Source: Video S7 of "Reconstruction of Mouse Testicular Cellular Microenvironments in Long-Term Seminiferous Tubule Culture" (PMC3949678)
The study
The authors cut mouse seminiferous tubules into fragments about 1 mm long, let them attach to culture wells, and keep all the tubule cell types (Sertoli cells, peritubular myoid cells, spermatogonia and others) together without sorting or purifying them. They ask how well spermatogonia can be maintained this way and how the cells behave over weeks.

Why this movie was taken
It is a long-term follow-up of one area of such a culture. It is a single transmitted-light view (the paper monitored cultures by phase contrast), with no fluorescent marker, so colour and brightness do not report any cell type. Cultures were kept at 37°C in DMEM/F12 with 15% serum, with medium changed every 2-3 days; no treatment is mentioned for this movie. Pictures were taken every 1-4 days; the day is printed, from day 2 to day 42. The picture sits at different positions on a black background in different frames. Scale, mouse strain and age are not given for this movie; the paper uses adult mice unless stated otherwise.

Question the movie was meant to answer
How does the arrangement of the cells in the culture change, if at all, over several weeks?

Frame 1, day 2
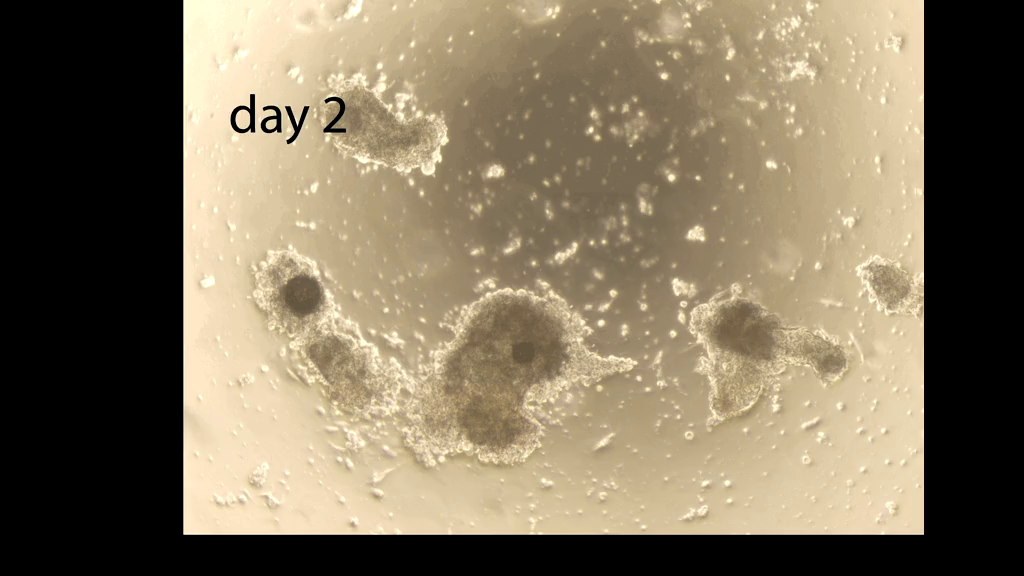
A seminiferous tubule is a tube of epithelium in which Sertoli cells, joined to one another by tight junctions, nurse germ cells from spermatogonia at the base to spermatids at the lumen. Contractile peritubular myoid cells and a basement membrane wrap the outside and hold the tube's shape. Cutting it into millimetre fragments opens the ends and breaks that containment while leaving the cells' neighbours in place. The experiment asks whether these unsorted cells, left together for weeks, keep, lose or rebuild an arrangement of their own.

At day 2 the fragments are still compact, thick pieces of tissue, dense enough to block light in their cores, and some remain elongated like the tubule they came from. Their margins are fringed with rounded, refractile cells, so tissue is probably spilling from cut ends and loosening at the surface. Many single round cells and small clumps lie between fragments; these are probably shed germ cells, many perhaps dying, since germ cells adhere poorly, but without a marker their identity is open. A few thin, spindle-shaped cells beside the fragments suggest that somatic cells, perhaps myoid, have begun to attach and crawl out. Most of the substrate is still bare, with no continuous cell layer yet.

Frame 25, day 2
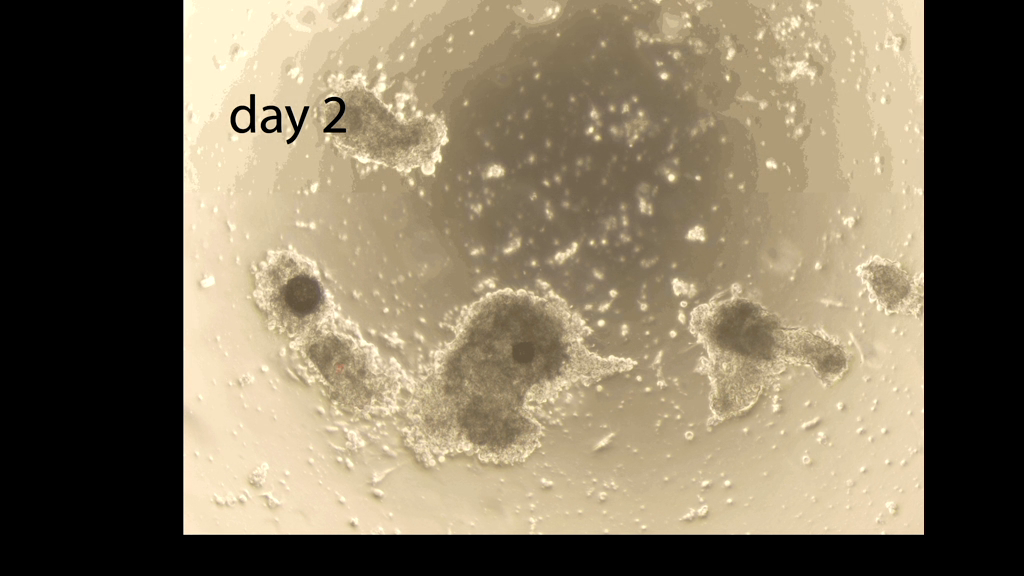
The culture has not changed, because this is still the same day-2 picture: every fragment, fringe cell and loose round cell keeps its exact place and outline, and the banding in the background comes from video compression, not from cells spreading. The stillness therefore says nothing about whether the tissue is quiescent. Living peritubular cells could be crawling, and germ cells detaching, within hours, but pictures taken one to four days apart record only the net result of such movements.

The day-2 arrangement, with separate dense fragments, shed cells and mostly bare substrate between them, remains the baseline. The first informative comparison will be the next dated picture, which can show whether somatic cells have spread out from the fragments and whether the loose round cells have persisted or been lost, some perhaps washed away at medium changes.

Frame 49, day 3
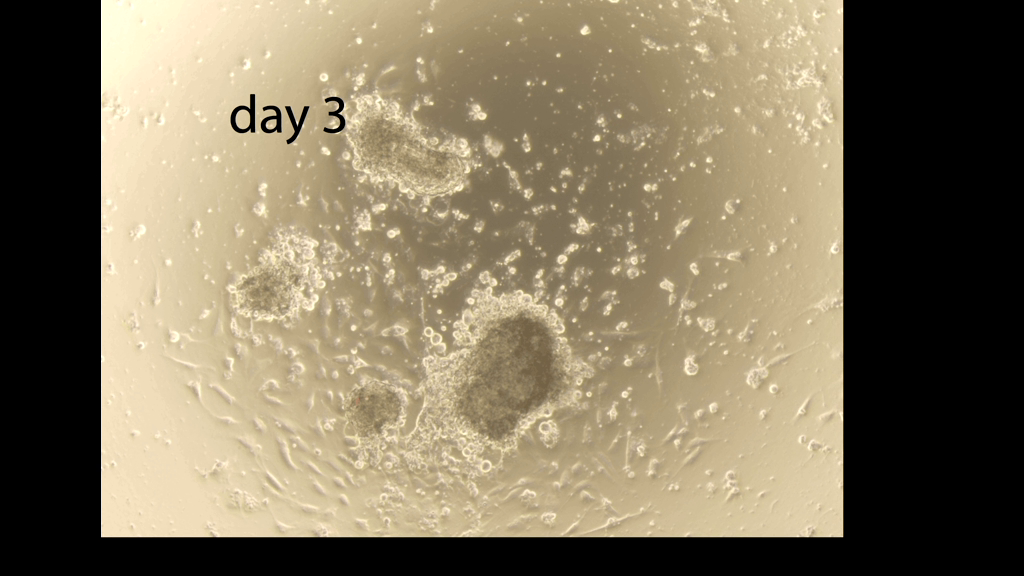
Somatic cells have attached and spread onto the substrate within about a day. Flat, elongated cells now occupy much of the formerly bare ground around the lower fragments, some lying roughly parallel in arcs. So many in one day points mainly to migration out of the tissue and flattening of cells already shed, with little time for division. They are probably peritubular myoid cells, though Sertoli or interstitial cells could look similar here.

The fragments are also reshaping. The largest has lost its pointed tail and become a more compact oval, and the joined pair beside it now appears as two separate clumps. Cell cohesion and actomyosin tension, no longer opposed by an intact tubule wall, probably drive the rounding. Refractile round cells still bead the margins and lie scattered among the spreading cells.

The branched fragment is missing from its place. It probably detached, perhaps during handling or a medium change, so not every fragment was firmly anchored at day 2.

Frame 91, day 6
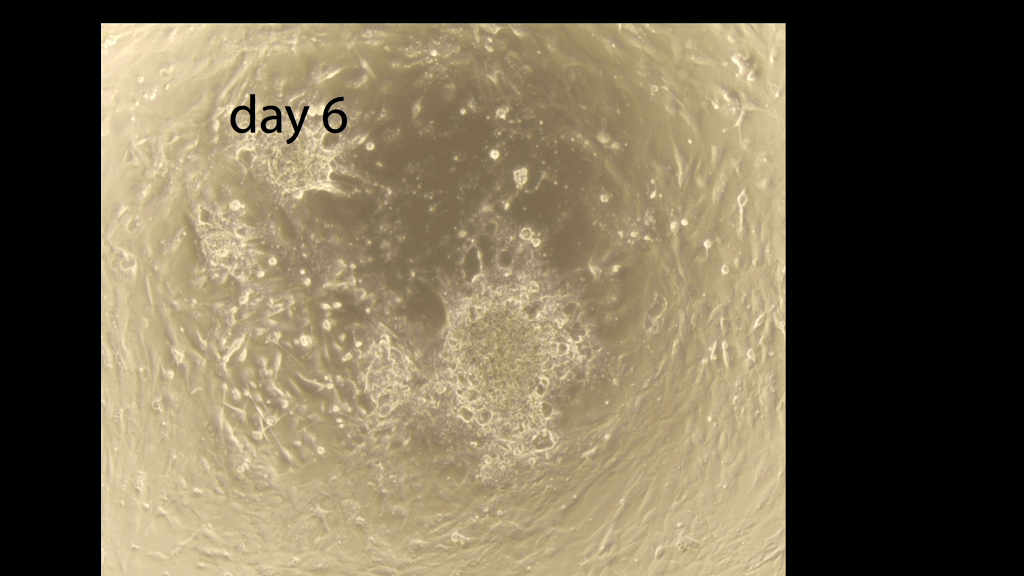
The fragments are losing thickness and settling onto the substrate. By day 4 the largest had lost most of its dense, light-blocking core while its margin was still crowded with round cells; by day 6 it is a thinner, granular island with clear gaps around its edge, covering about the same ground as before, while the smaller fragments have shrunk to small granular clumps. Loss or outward crawling of cells, germ cells probably among them, would thin the core without enlarging the island. Adhesion to the substrate may also be winning over the cohesion that rounded the tissue, so the day-3 compaction was only transient.

Elongated cells have meanwhile filled most of the outer ground, aligned in arcs around the islands. Serum-driven division probably now adds to migration, and crowding would align neighbours. This fits peritubular myoid cells, though identity remains open.

Most loose round cells disappeared between days 4 and 6. They probably died or were washed away, and Sertoli cells, known phagocytes of dying germ cells [PMC5605700], may have cleared some. Cells now bridge the large island and its smaller neighbour, but no tubule-like structure has formed.

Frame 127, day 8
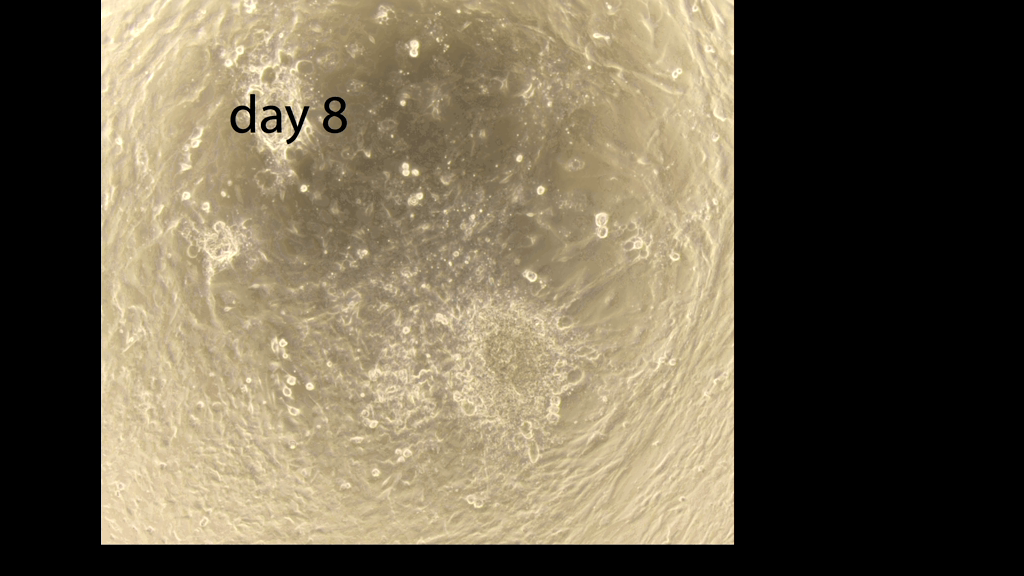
The attached cells opened a gap in their layer and closed it again within two days. At day 7, cells in the patch beside the smaller island stood apart as short spindles and rounded bodies, and the island faced them with a sharp, thickened edge. A taut cord also ran outward from the large island. This suggests a contractile layer pulled free and recoiled, leaving weakly spread cells behind; myoid contractility could supply the force, but local detachment during handling is also possible.

By day 8 flat cells cover most of that patch, only a few round cells remain, and the cord has given way to fine strands. Such speed suggests respreading and migration from the margins more than division. Cells also extend into the formerly sparse ground above the islands, and the outer cells form a denser, aligned sheet. The two lower islands now merge through a thin, granular zone, so the layer is becoming continuous, still without tubule-like structure.

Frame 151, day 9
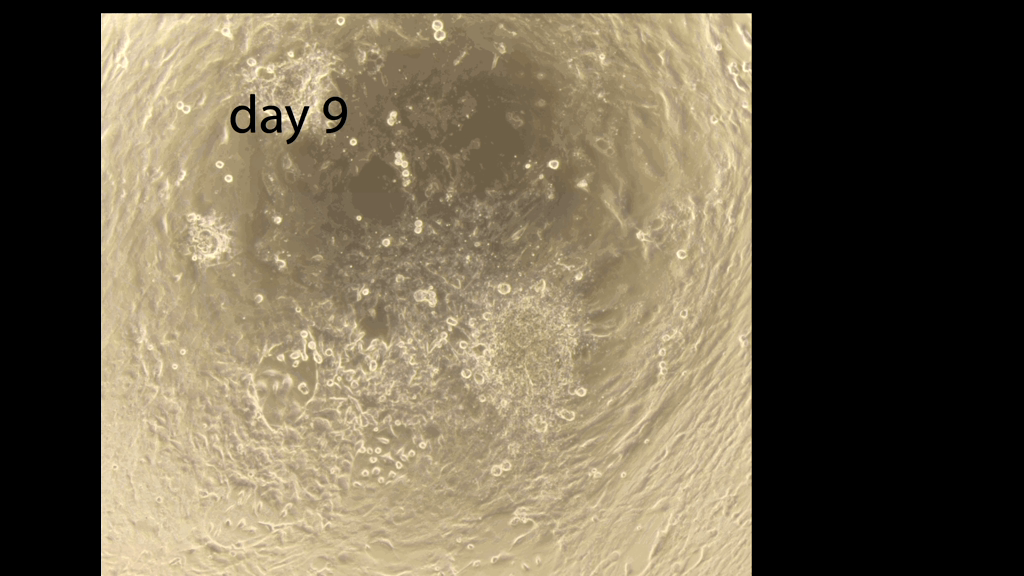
The attached layer has opened again beside the merged lower islands, so the closure seen at day 8 did not hold. One new gap is rounded and bounded by a thin, smoothly curved edge, as expected if contractile cells pull tangentially along a free margin. Another, just below the merged islands, holds about a dozen separated round cells where a nearly continuous layer lay a day earlier. Cells around both gaps look shorter and rougher-edged, so many have probably retracted. A second opening in this neighbourhood suggests a lasting local imbalance, with tension exceeding adhesion, though a medium change could have triggered the tear. The round cells could be retracted somatic cells, dividing or dying cells, or exposed germ cells.

Elsewhere, the outer aligned sheet remains intact. The small clump on the smaller island's outer side, a remnant of one of the day-2 fragments, has tightened into a rounder body, and its trailing strand is no longer evident. The layer is thus still remodelling, without forming a tubule.

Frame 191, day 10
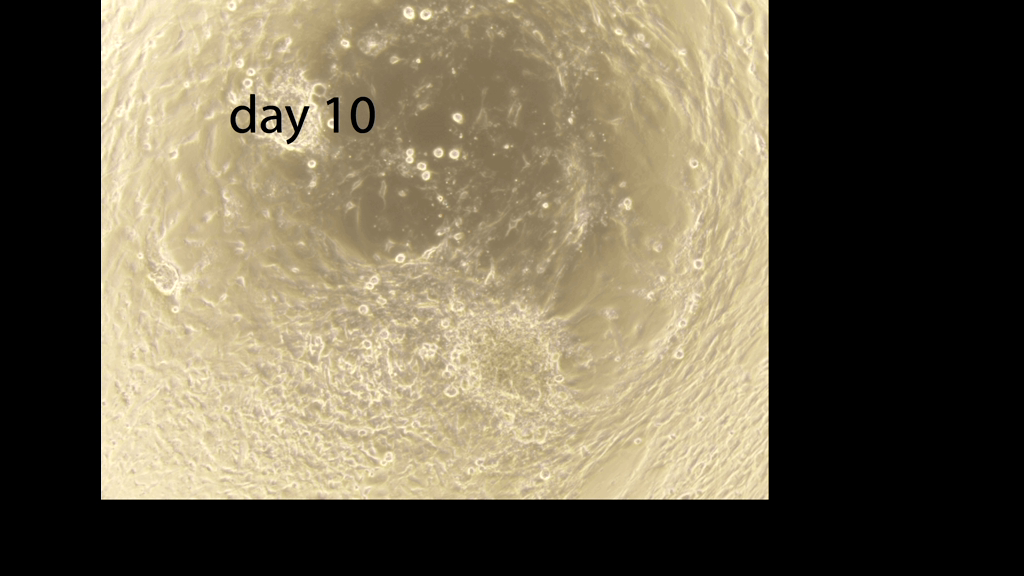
The torn sheet has resealed within about a day: neither the round gap nor the pocket of separated round cells is visible, and short, rough-edged cells now fill both sites. Such speed points to the retracted cells respreading and neighbours moving in, with division adding little. It also suggests that many of those round cells were living somatic cells. The imbalance I called lasting at day 9 looks instead like local cycles of pulling loose and reattaching.

Tension seems to have shifted to the upper side of the merged islands. The granular zone there has drawn back to a curved, bright margin, facing sparse ground with only scattered spindle and round cells. Strands fan from the large island's corner across a smooth zone toward the aligned outer sheet, as though cells there are stretched between two anchors. The fragment remnant beyond the smaller island has flattened from a round body into a small crescent, probably by spreading or losing cells. No tubule-like structure is evident.

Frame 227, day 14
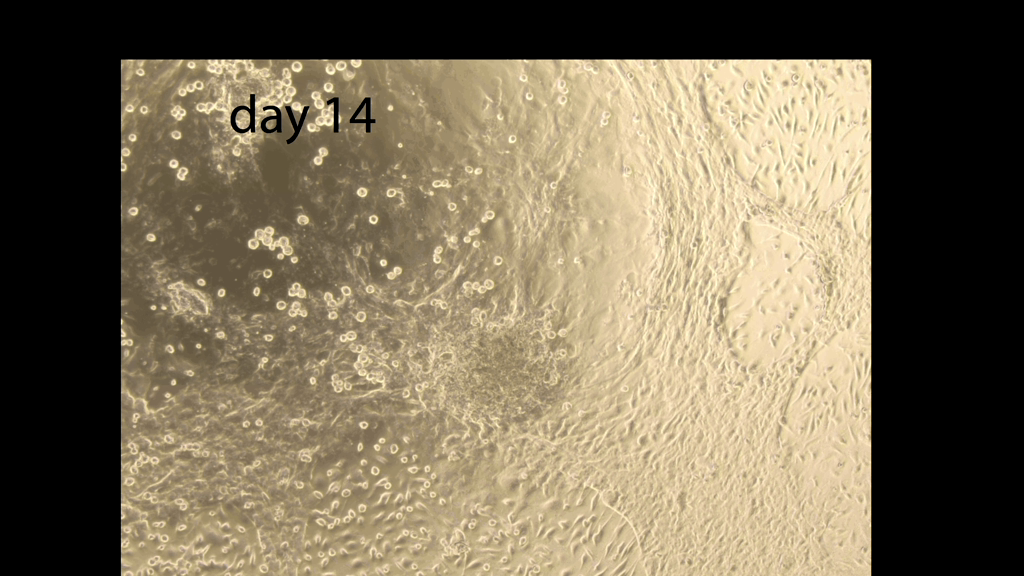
The somatic sheet is gathering into thick bands around sparse openings, which suggests that contraction now outweighs the resealing seen at day 10. By day 11 it had opened on the flank, the side of the large island away from the smaller one, and also below the merged islands; the bright, curved rim of one flank opening had elongated cells strung from it like tethers, as if under tension. By day 14 the flank holds several adjoining openings with smoother rims, although some of this ground was out of view at day 10, and the ground below the large island is still open along a smooth curved edge. Aligned cells crowd into the bands between the flank openings, and short, separate spindles remain inside. Contractile cells, probably myoid, could bundle this way by pulling along free margins. My picture of local tear-and-reseal cycles now looks too limited, because the openings are multiple and larger.

The large island persists as a dense granular mass. Beside it, smooth sheet covers ground that was exposed at day 11. Round, refractile cells are far more numerous, singly and in clusters; they could be detaching or dying somatic cells, dividing cells or germ cells. The bands are not yet demonstrably tubules.

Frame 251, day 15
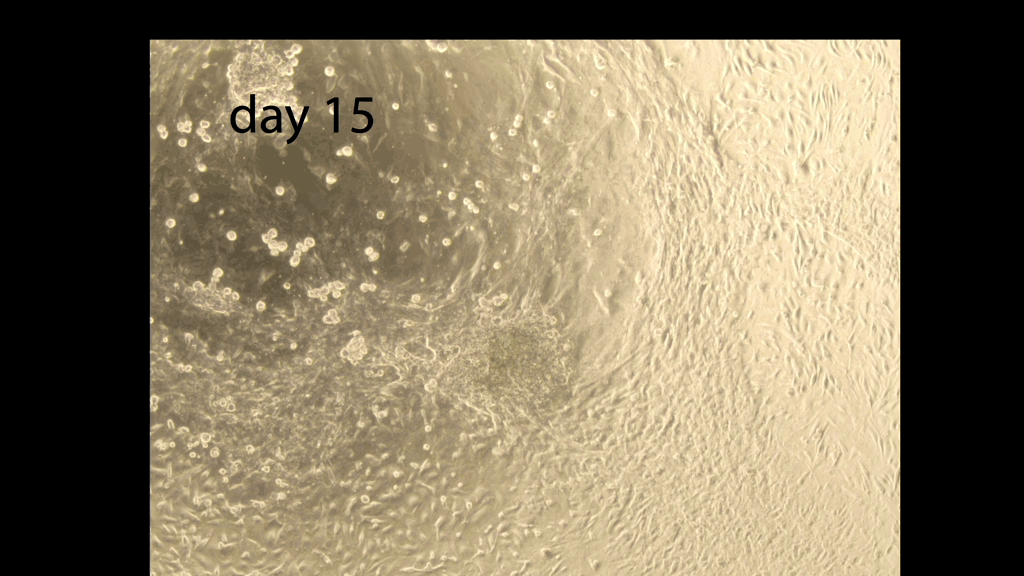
The somatic sheet has closed its flank openings within a day, so the bands were releasing and respreading rather than consolidating into tubule walls. The smooth rims are gone apart from a short ridge where one margin ran. Short, elongated cells now cover nearly all the former gaps, though more sparsely than in the neighbouring aligned band. The curved rim below the large island has vanished too. Cells in the bands probably relaxed and moved inward while the spindles already inside spread out; one day leaves little time for division. My day-14 view that contraction was outweighing resealing was wrong, and the tear-and-reseal picture holds even for large openings.

Loose round cells are fewer, especially below the large island, where flat spindles now predominate. Some probably respread, while others may have been washed away. Beside the large island, loose round cells have drawn into a tight granular clump. The clump farther up is different: it is probably the remnant of the upper tubule fragment, which had flattened into a diffuse patch by day 11 and has now rounded up again, so old tubule tissue can regain cohesion. The large island itself persists.

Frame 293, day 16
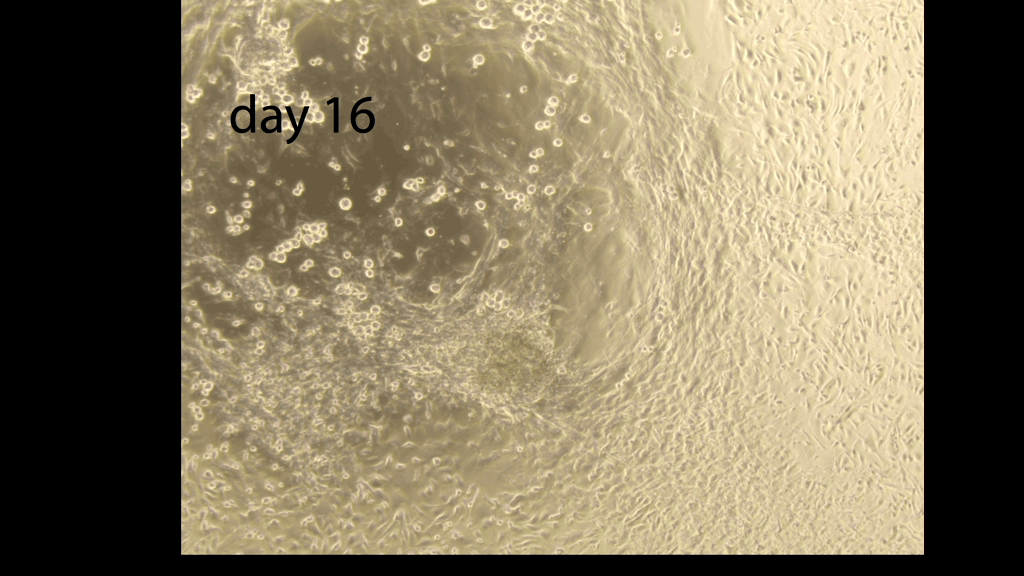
The flank stays closed for another day, so the respread sheet is holding for now: short elongated cells still cover the former openings, and the ridge marking an old margin has faded to a faint streak.

Tension instead seems to gather around the large island. Its flank-side edge is sharper, facing a smooth zone framed by arcs of aligned cells, while cells on the opposite side stream toward it in straighter lines. Contractile cells, probably myoid, could be pulling on the island as an anchor, though a focus change may exaggerate these edges.

The tight clump beside the island is gone, and loosely grouped round cells lie near its site. It probably came apart or detached, so the cohesion I inferred at day 15 did not last. Round cells are again numerous, in clusters and chains, and among the lower spindles. Clusters could come from division, aggregation or resettling of shed cells; their identity and survival remain open. No tubule is evident.

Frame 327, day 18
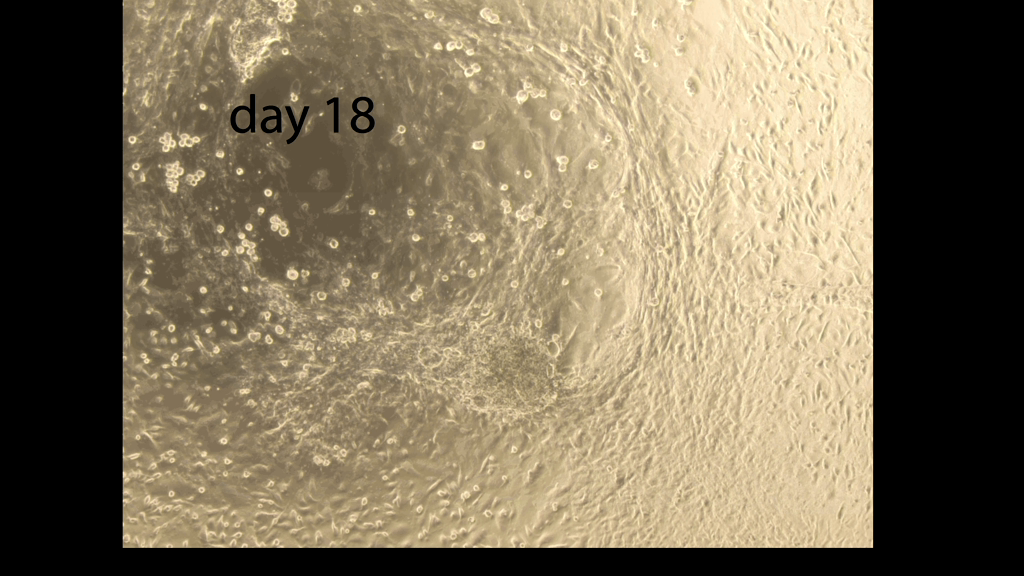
The somatic sheet is closing in on the large island. The smooth zone on its flank side was still long at day 17 but is now a small oval. Strands running up from the island cross its former upper end, and elongated cells pack into a tighter arc that continues around the thick area above. Inward migration and alignment along lines of tension, probably by myoid cells, could both contribute. I cannot tell whether the smooth zone is bare substrate or thinly spread cells.

The sheet also went through another brief opening. At day 17 the ground just below the island was a smooth, sparse patch with a sharp, curved margin against the aligned sheet; by day 18 that margin is gone and spread cells cover the site. Tearing and resealing within about a day therefore continues even as the arc tightens.

The longest chain of round cells beyond the island had broken up by day 17, yet other small clusters remain there at day 18 in changed places. They are loosely held and shifting, so they are poor candidates for colonies growing in place, but their identity and survival stay open. The clump farther up, probably the upper fragment's remnant, persists.

The outer flank remains closed, so its resealing has now lasted three days. The curved bundle still encloses no demonstrable tubule.

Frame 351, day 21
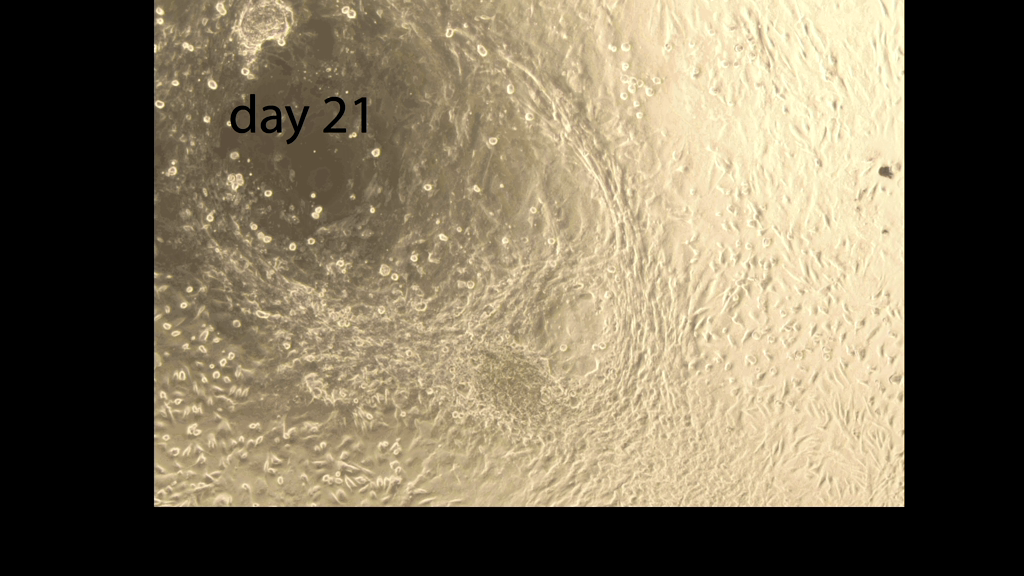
The somatic sheet is condensing its curved band into a tighter cord. Over three days, the loosely packed arc beyond the large island has drawn into a narrow bundle of long, parallel cells, while cells just outside it now look sparser, shorter and more separate. Contractile cells, probably myoid, could be pulling along the arc and recruiting neighbours. Cell loss could also thin the flank, which has no rimmed hole but is less uniformly covered than at day 18. Farther out, slender cells form fanlike, aligned groups, as crowded spindle cells often do.

Inside the bend, the smooth zone has shrunk to a small, rounded patch enclosed by granular cells, so closure around the island continues. The clump farther up is now a compact, sharply bounded ball, which supports stronger cohesion there. The clusters of round cells have largely gone, again favouring loss or dispersal over stable colonies. The cord is the most persistent multicellular arrangement so far, but shows no demonstrable lumen.

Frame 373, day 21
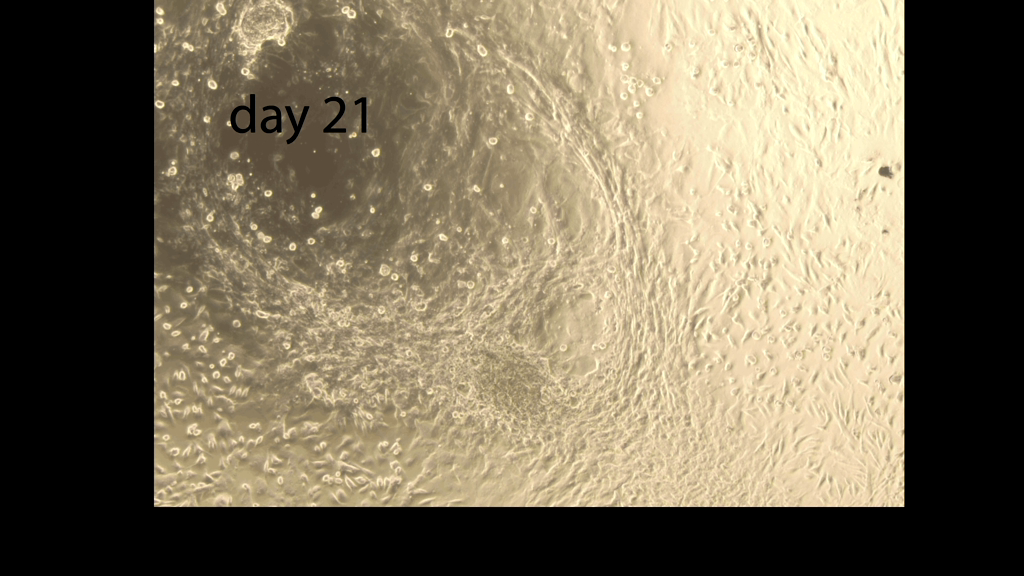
The culture shows no biological change, because this is still the day-21 picture: the cord, the rounded patch beside the large island, the compact clump and each loose round cell keep the same place and outline. The ground inside the bend looks slightly darker and smoother, but video compression accounts for that, so it is not evidence of thickening tissue or of cells leaving.

The stillness therefore cannot show whether the cord is a stable structure or a bundle held under tension that could release, as the day-14 bands did within a day. The next dated picture can separate these. A cord that stays narrow or recruits more cells would support lasting condensation, while one that loosens would fit another pull-and-respread cycle, probably driven by contractile somatic cells.

